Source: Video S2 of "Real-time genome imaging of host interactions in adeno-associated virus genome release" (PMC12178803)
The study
The authors add AAV2 vectors with a self-complementary genome to cultured human U2OS cells and film vector genomes after they leave the capsid, with and without drugs acting on calcium or DNA-repair proteins.

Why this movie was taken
To follow individual genomes over time in untreated, transduced cells. The cells express the bacterial protein OR fused to GFP (green). It binds an ANCH sequence in the vector genome and accumulates there, so an accessible double-stranded genome should appear as a small bright green spot. The vector also encodes mCherry, but no magenta is visible in the two frames checked. A white triangle, present in the last frame, probably marks a genome. The caption describes one optical slice from a stack of 9 (8 µm), at 30 min per frame; start time not given. Scale bar 5 µm.

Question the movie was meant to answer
How do the positions of individual genomes change over time, relative to the nucleus and to the cell as a whole?

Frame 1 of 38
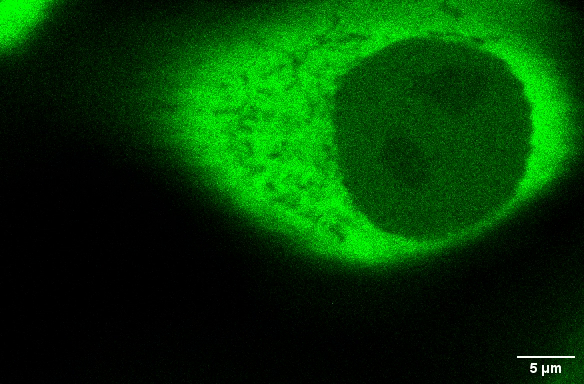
This U2OS cell carries a reporter for uncoated AAV genomes: OR-GFP, which binds the ANCH sequence in double-stranded DNA and gathers there in many copies. From other work, AAV2 enters by endocytosis, escapes into the cytosol and generally passes into the nucleus as a capsid before releasing its DNA. A self-complementary genome can then fold into a duplex without waiting for second-strand synthesis. A genome inside its capsid is hidden from OR, so a spot should report release and accessibility, not virus arrival. The experiment asks where such genomes sit and how they move relative to the nucleus and the cell.

At this point OR-GFP is unbound or too dispersed to mark any genome. It fills the cytoplasm and is much weaker in the nucleus, which suggests that little of the protein enters or stays there. That low nuclear background should help a bound genome stand out. Two still dimmer nuclear regions are probably nucleoli, whose dense contents exclude the protein, and the dark threads and patches in the cytoplasm are probably mitochondria and other organelles that do the same. The smooth, rounded nucleus, about 17 µm across, shows no focus, so this slice gives no evidence of an accessible genome yet; one at another depth would be missed.

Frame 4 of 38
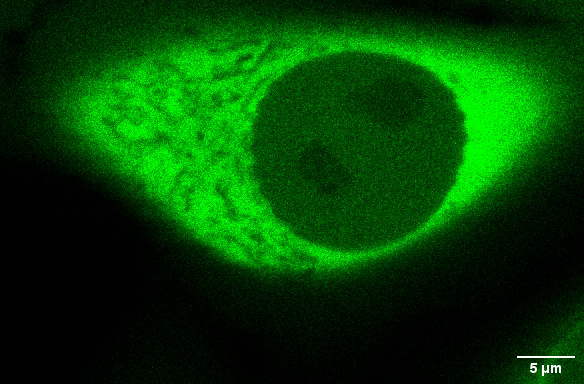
OR-GFP still marks no accessible genome after about 1.5 h, if the interval is 30 min. The nucleus stays dim and without a lasting focus, and the protein remains mostly cytoplasmic; one faint speck near the lower envelope at 1 h is too weak and brief to count. Capsids may not have arrived or opened, or a genome may lie outside this slice.

The cell itself is changing shape. Cytoplasm now forms a broad wedge on the side of the nucleus that had only a narrow rim, probably through actin-driven spreading, although a change in focal depth could contribute. Organelles have rearranged too, and long threads, probably mitochondria, now curve beside the nucleus.

The nucleus shifted about 6 µm across the field, mostly in the first interval. Neighbouring cells shifted the same way, so field drift may explain much of this. The line joining the two probable nucleoli turned by about 12° clockwise, so the nucleus may also have rotated slightly, though a different cutting depth could mimic this. The nucleoli are useful internal landmarks: a genome could appear to travel simply because its nucleus shifts or turns.

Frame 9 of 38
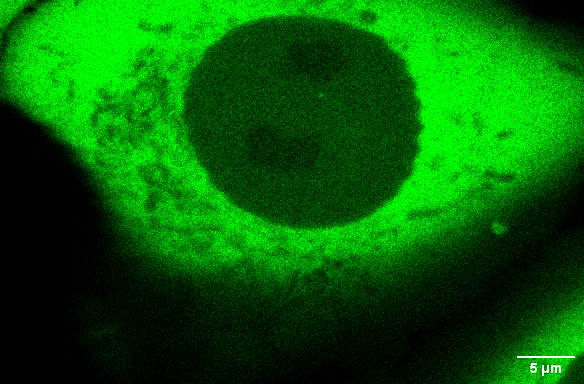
The nucleus now probably holds its first accessible AAV genome in this slice: OR-GFP forms a tiny focus between the two probable nucleoli, first seen one frame ago, about 3.5 h into the movie if the interval is 30 min. A likely explanation is that a capsid released its self-complementary DNA, which folded into a duplex and let OR-GFP accumulate on ANCH. The faint focus may mean that few copies are bound; a genome drifting in from another depth could also look like a first appearance.

The nucleus moved about 1.5 µm between the two sightings, and the focus moved with it, shifting no more than about 1 µm within it. That fits DNA constrained in the nucleoplasm, but two points cannot establish this. Over the whole 2.5 h both nucleoli also swing about 20–25° counterclockwise around the nuclear centre, opposite to the smaller turn before, so the nucleus is probably rotating as well as shifting, although the changing outline of the lower nucleolus points to some change in depth.

The cell meanwhile shows more cytoplasm on both sides, and the nuclear outline widened from about 18.5 to 20.5 µm, suggesting spreading and flattening, or a changed focal level. The larger, ring-like body at the cell margin is more likely a vesicle or debris than a genome.

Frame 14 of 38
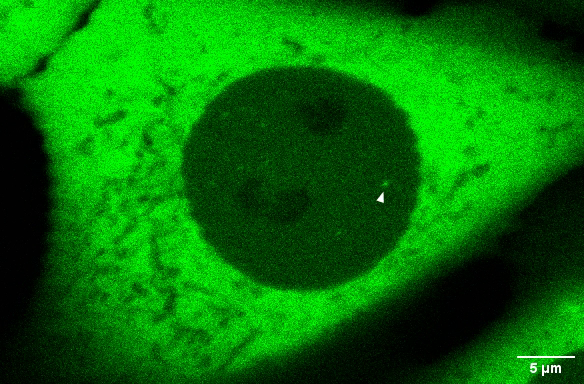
The nucleus now holds several OR-GFP foci, so more AAV genomes have probably become accessible, although genomes from other depths could also have entered this slice. The authors' marker picks out a focus on the side of the nucleus away from the lower nucleolus, first marked at about 5.5 h (30 min per frame) and brighter by 6.5 h. More OR-GFP may have bound its ANCH sites, or the genome may sit better in focus. It is probably not the earlier focus, which was last clear near the upper nucleolus one frame before and about 6 µm away.

The marked genome stayed within about 1 µm of its place in the nucleus over an hour, roughly 3–4 µm from the envelope, which supports confined motion. Fainter foci come and go, so most cannot be tracked.

The nucleus travelled about 5 µm as cytoplasm expanded ahead of it. The neighbour on that side moved little, so cell migration and spreading fit better than field drift.

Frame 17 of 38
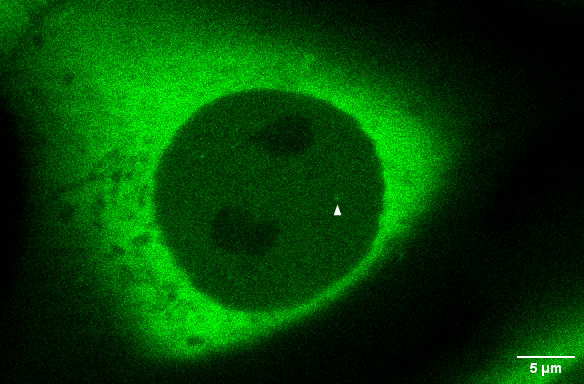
The accessible AAV genomes remain in the nucleoplasm as the nucleus shifts about 3 µm. Two OR-GFP foci became clear opposite the marked genome in the next frame, about 2 µm apart. One lies where a faint focus was already present, so its brightening could reflect more OR-GFP on ANCH or better focus.

The marked genome moved about 1.5 µm inward relative to the nucleus, while the nucleoli largely kept their arrangement. Its distance from the main focus opposite fell from roughly 15 to 12 µm, so the genomes seem to move modestly and independently of the nucleus. This loosens the earlier 1 µm limit, though part of the apparent shift may come from focus.

All foci faded in the last interval, but this is weak evidence for OR-GFP release or genome loss: thin cytoplasm and neighbours blurred away together while the nucleoli sharpened, so the slice probably now lies higher in the cell. Neighbouring edges had earlier shifted along with the nucleus, so field drift may contribute to its displacement.

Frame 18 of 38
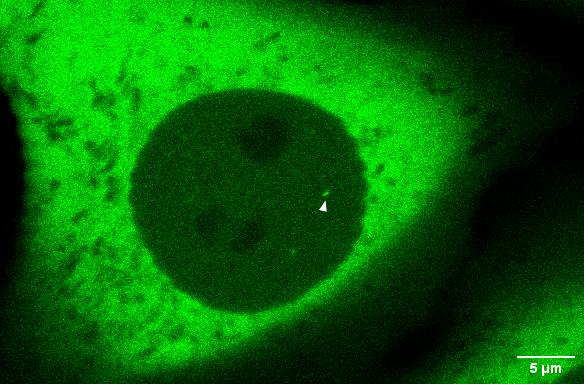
The marked AAV genome is still in the nucleus and still bound by OR-GFP at about 8.5 h (30 min per frame). Its focus, almost lost one frame ago, is now the brightest in this slice. The thin cytoplasm, its organelles and the neighbouring cell came back into view with it, so the slice has probably returned to a lower level. That supports the earlier view that the fading was not genome loss, although added OR-GFP binding cannot be excluded. The focus is slightly elongated, perhaps because the DNA moved during the scan or two genomes lie close together.

The nucleus shifted nearly 2 µm, while the genome moved about 1 µm within it, outward to roughly 3.5 µm from the envelope. This partly reverses its inward step, as expected for local wandering rather than directed transport.

A fainter focus returns nearer the lower nuclear edge, within about 1 µm of where a similar one was seen between 5.5 and 7.5 h, so it is probably the same genome back in the slice rather than a new release. The main focus on the opposite side is no longer clear. The lower nucleolus again shows as two bodies, probably lobes cut at another depth.

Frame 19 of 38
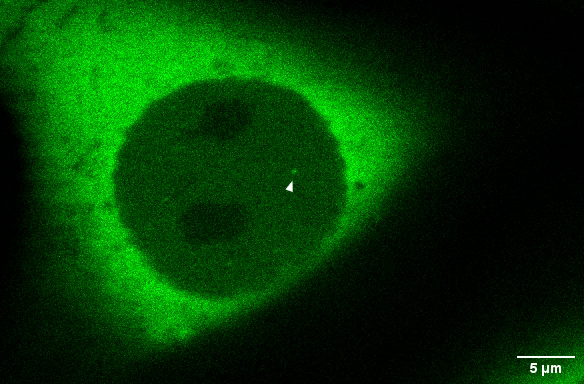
The marked AAV genome remains accessible and bound by OR-GFP inside the nucleus at about 9 h, and it mostly travels with the nuclear interior. The nucleus shifts about 2 µm. Measured against the nuclear outline, the genome moves nearly 1.5 µm and now lies about 4.5 µm from the envelope. Yet its distance from the upper nucleolus barely changes (about 7 µm), and that from the lower one falls by less than 1 µm. Both nucleoli and the genome also swing counterclockwise around the nuclear centre, the line between the nucleoli by about 14° and the genome by about 8°. Nuclear rotation, with some tilt or a different cutting depth, therefore explains much of the genome's apparent step. The independent movement inferred earlier from the outline may be overstated.

The focus is dimmer and rounder, and the faint one near the lower edge is nearly gone. Thin cytoplasm and neighbours have blurred again while the nucleoli sharpen, so the slice probably lies higher, and genome loss is not needed. The two lower nucleolar bodies now appear joined, supporting lobes of one nucleolus.

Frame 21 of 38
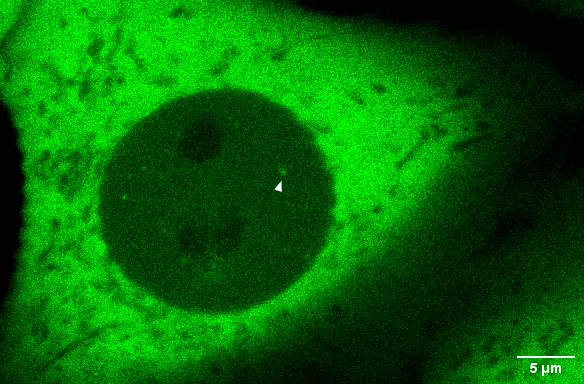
The nucleus appears to be turning, carrying the marked AAV genome with its interior. Over the hour to about 10 h, both nucleoli and the genome swing the same way around the nuclear centre, by roughly 10–15°, while the nucleus shifts about 1.5 µm. The genome moves about 1 µm relative to the outline, yet stays about 7.5 µm from the upper nucleolus and 8 µm from the lower one. This strengthens the rotation explanation for its apparent wandering and suggests DNA confined in the nucleoplasm, though its position in depth is unknown.

On the opposite side, a focus now sits near the envelope, over 3 µm from one seen half an hour earlier and against the turn. It is probably a different genome brought into view: organelles and neighbours have sharpened and the lower nucleolus again appears as two lobes, so the slice probably lies lower. Diffuse patches beside that nucleolus could be out-of-focus genomes or cytoplasm beneath or folded into the nucleus.

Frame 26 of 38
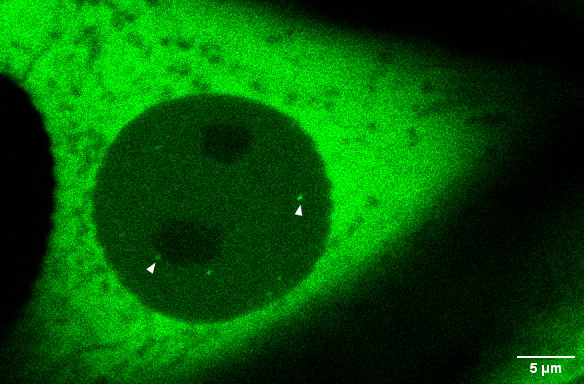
The nucleus reverses its turn and carries its accessible AAV genomes back with it. Over the 2.5 h to about 12.5 h, both nucleoli swing roughly 25° clockwise, opposite to the turn up to 10 h and nearly cancelling what had built up since about 8.5 h, with most of the return in the first hour, while the nucleus itself shifts less than 1 µm. In other work, slow cells with round nuclei show nuclear rotation, and microtubule motors and actin position the nucleus through links in its envelope (PMC6527386); here such forces would be rocking the nucleus rather than spinning it one way.

A focus near the opposite envelope turns about 20° at nearly constant radius before it disappears, perhaps by leaving the slice. The first marked genome follows by about 15–20° but ends 1 µm or so nearer the envelope, suggesting modest local motion within the rotating interior. A second marked genome, first labelled at 10.5 h, stays close to the edge of the lower nucleolus, though contact cannot be established. Other foci appear toward the lower envelope, from new release or entry into focus.

The cell margin withdraws on the opposite side, thinning the cytoplasm there from about 6.5 to 3 µm, so the genomes' distance to the cell edge changes without matching movement inside the nucleus.

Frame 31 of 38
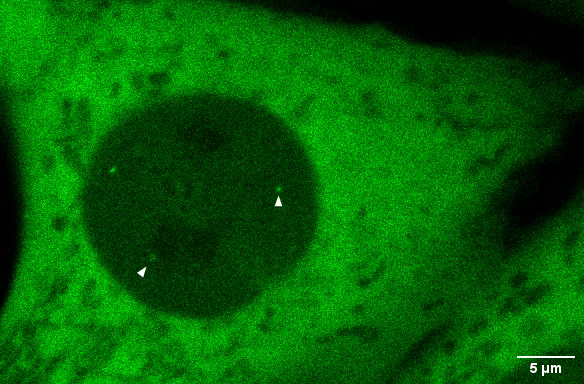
The accessible AAV genomes keep their neighbourhoods in the nucleus while the cell spreads around them. Over the 2.5 h to about 15 h, nuclear turning is smaller and less steady: the marked genomes drift slightly clockwise, then swing back about 10° counterclockwise in the last 1.5 h, with the lower nucleolus turning alongside. Both genomes end within about 1 µm of their starting places relative to the nuclear outline, and the second still hugs that nucleolus, supporting confinement.

On the opposite side, a faint inner focus brightens alongside an outer one. In the last frame only one bright focus remains, within 1 µm of the outer position but over 3 µm from the inner, so the inner genome more likely left the slice than jumped. Faded nucleoli and a softer nuclear edge point to a lower slice, which also explains the lost lower foci without genome loss.

The withdrawn margin re-expands gradually, from about 3 to 4.5–5 µm of cytoplasm, mostly in the first two hours. The opposite wedge broadens too, though its final jump probably reflects depth.

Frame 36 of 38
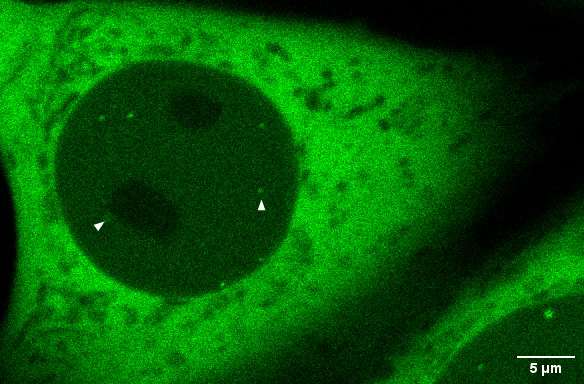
The nuclear interior turns almost as one unit and carries at least four AAV genomes with it. From about 15 to 16 h the nucleoli turn a further 10° or so counterclockwise. Then the direction reverses: from about 16.5 to 17.5 h, both nucleoli, both marked genomes and the pair of OR-GFP foci on the opposite side all swing about 20° clockwise. The pair stays about 2.5 µm apart, and each genome keeps nearly the same radius. This is strong evidence that rotation causes most of their displacement, with about 1 µm of local motion added. The second marked genome stays at the nucleolar edge, though very faint.

The nucleus also shifts about 3 µm, but neighbours move too, so field drift may contribute. Sharper nucleoli and blurred thin cytoplasm suggest a higher slice, which makes the apparent margin retreat doubtful. The inner focus of the pair reappeared at this level, so that genome had not been lost. Foci near the envelope may likewise have entered the slice. A neighbouring nucleus, in view since about 16.5 h, holds a bright, broader focus, perhaps several clustered genomes.

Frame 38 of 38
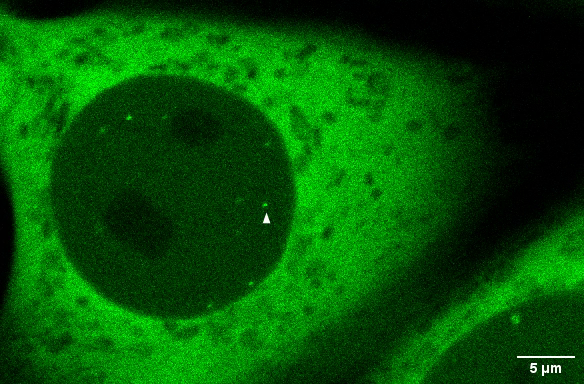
The nucleus nearly stops turning, so the small local motion of its AAV genomes becomes visible. Between about 17.5 and 18.5 h the nucleoli, the lower-envelope foci and most other OR-GFP foci rotate by only about 3–8°. The first marked genome does not follow: it slips about 2–4° the other way and ends roughly 0.7 µm farther out, about 2.6 µm from the envelope. Once the shared turn is removed, it has moved about 0.8 µm. The inner member of the opposite pair also moves outward by about 1 µm, while the pair stays about 2.5 µm apart. This fits constrained wandering, but the nuclear outline widens slightly and another focus on the marked genome's side also shifts outward, so slight tilt or flattening may account for part of it.

The marked genome brightens while the outer one opposite fades, so the foci probably lie at different depths. The second marked genome is no longer labelled and leaves at most a trace at its expected place; departure from the slice is likelier than loss, but unproven. Faint new foci beside the upper nucleolus and inward of the marked genome may be newly accessible genomes or ones entering focus.

The nucleus shifts about 1.5 µm, but the neighbour's focus moves about 3 µm in a different direction, so uniform field drift cannot explain both. No tracked genome visibly leaves the nucleus.

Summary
OR-GFP reports when an AAV genome becomes accessible double-stranded DNA by gathering on ANCH as a focus. Its low nuclear background makes such foci visible. At 30 min per frame, no focus is visible at 0 or 1.5 h. The first clear one appears in the nucleus at about 3.5 h, and several are present by 6.5 h. Probably capsids opened and the self-complementary DNA formed duplexes, though release itself is not seen and genomes can enter the slice from other depths.

One marked genome is followed from about 5.5 to 18.5 h, and a second, beside the lower nucleolus, from 10.5 to about 17.5 h. Meanwhile the cell spreads, withdraws and partly re-expands, and the nucleus shifts by many micrometres, partly perhaps from field drift. The nucleus also rocks back and forth, carrying nucleoli and genomes with it. Foci fade and return as the slice changes depth, so disappearance is not evidence of genome loss. By 18.5 h about eight foci are visible, some faint.

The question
The movie answers this partly. Relative to the field, the marked genome moves roughly 10 µm between frames 14 and 38, about as far as the nucleus. Within the nucleus it stays 5.5–8 µm from the centre, and most of its angular movement follows the nucleoli through each reversal (frames 14, 21, 26, 33, 38). About 1 µm of local wandering remains (36–38), and its distances to the nucleoli vary by about 2–3 µm. The genomes therefore look confined, with no tracked genome seen leaving the nucleus. Their position relative to the cell changes mainly because the nucleus and cell margin move. One slice every 30 min hides depth and fast motion, and most other foci cannot be tracked.

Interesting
1. The nucleus rocks instead of spinning one way. The line joining the nucleoli turns about 33° counterclockwise between frames 14 and 21, 25° back by frame 26, about 20° counterclockwise again by frame 33 and nearly 30° back by frame 38, ending close to its frame 14 direction. The marked genome follows each swing. A similar counterclockwise turn between frames 4 and 10 may be an earlier one. Cytoskeletal forces on the envelope may drive this. Confidence is high for the reversals, low for the cause; test with full stacks, a chromatin label, and dynein or actin inhibition.

2. The nuclear outline widens from about 17.5 to 21 µm, mostly by frame 14. Cell spreading may flatten the nucleus, or it may grow through the cell cycle; slice depth also contributes. Confidence is low to moderate; test by measuring volume and height with a lamin label and cell-cycle reporter, with and without AAV.

3. The neighbouring nucleus holds a bright focus about 0.5–0.6 µm wide, against 0.3–0.4 µm for most foci in the main nucleus (frames 34–38). Several genomes may cluster, or one may have been copied or joined with others. Confidence is low, since better focus or an OR-GFP aggregate is possible. Test with DNA FISH, virus lacking ANCH, and two distinguishable genome tags.

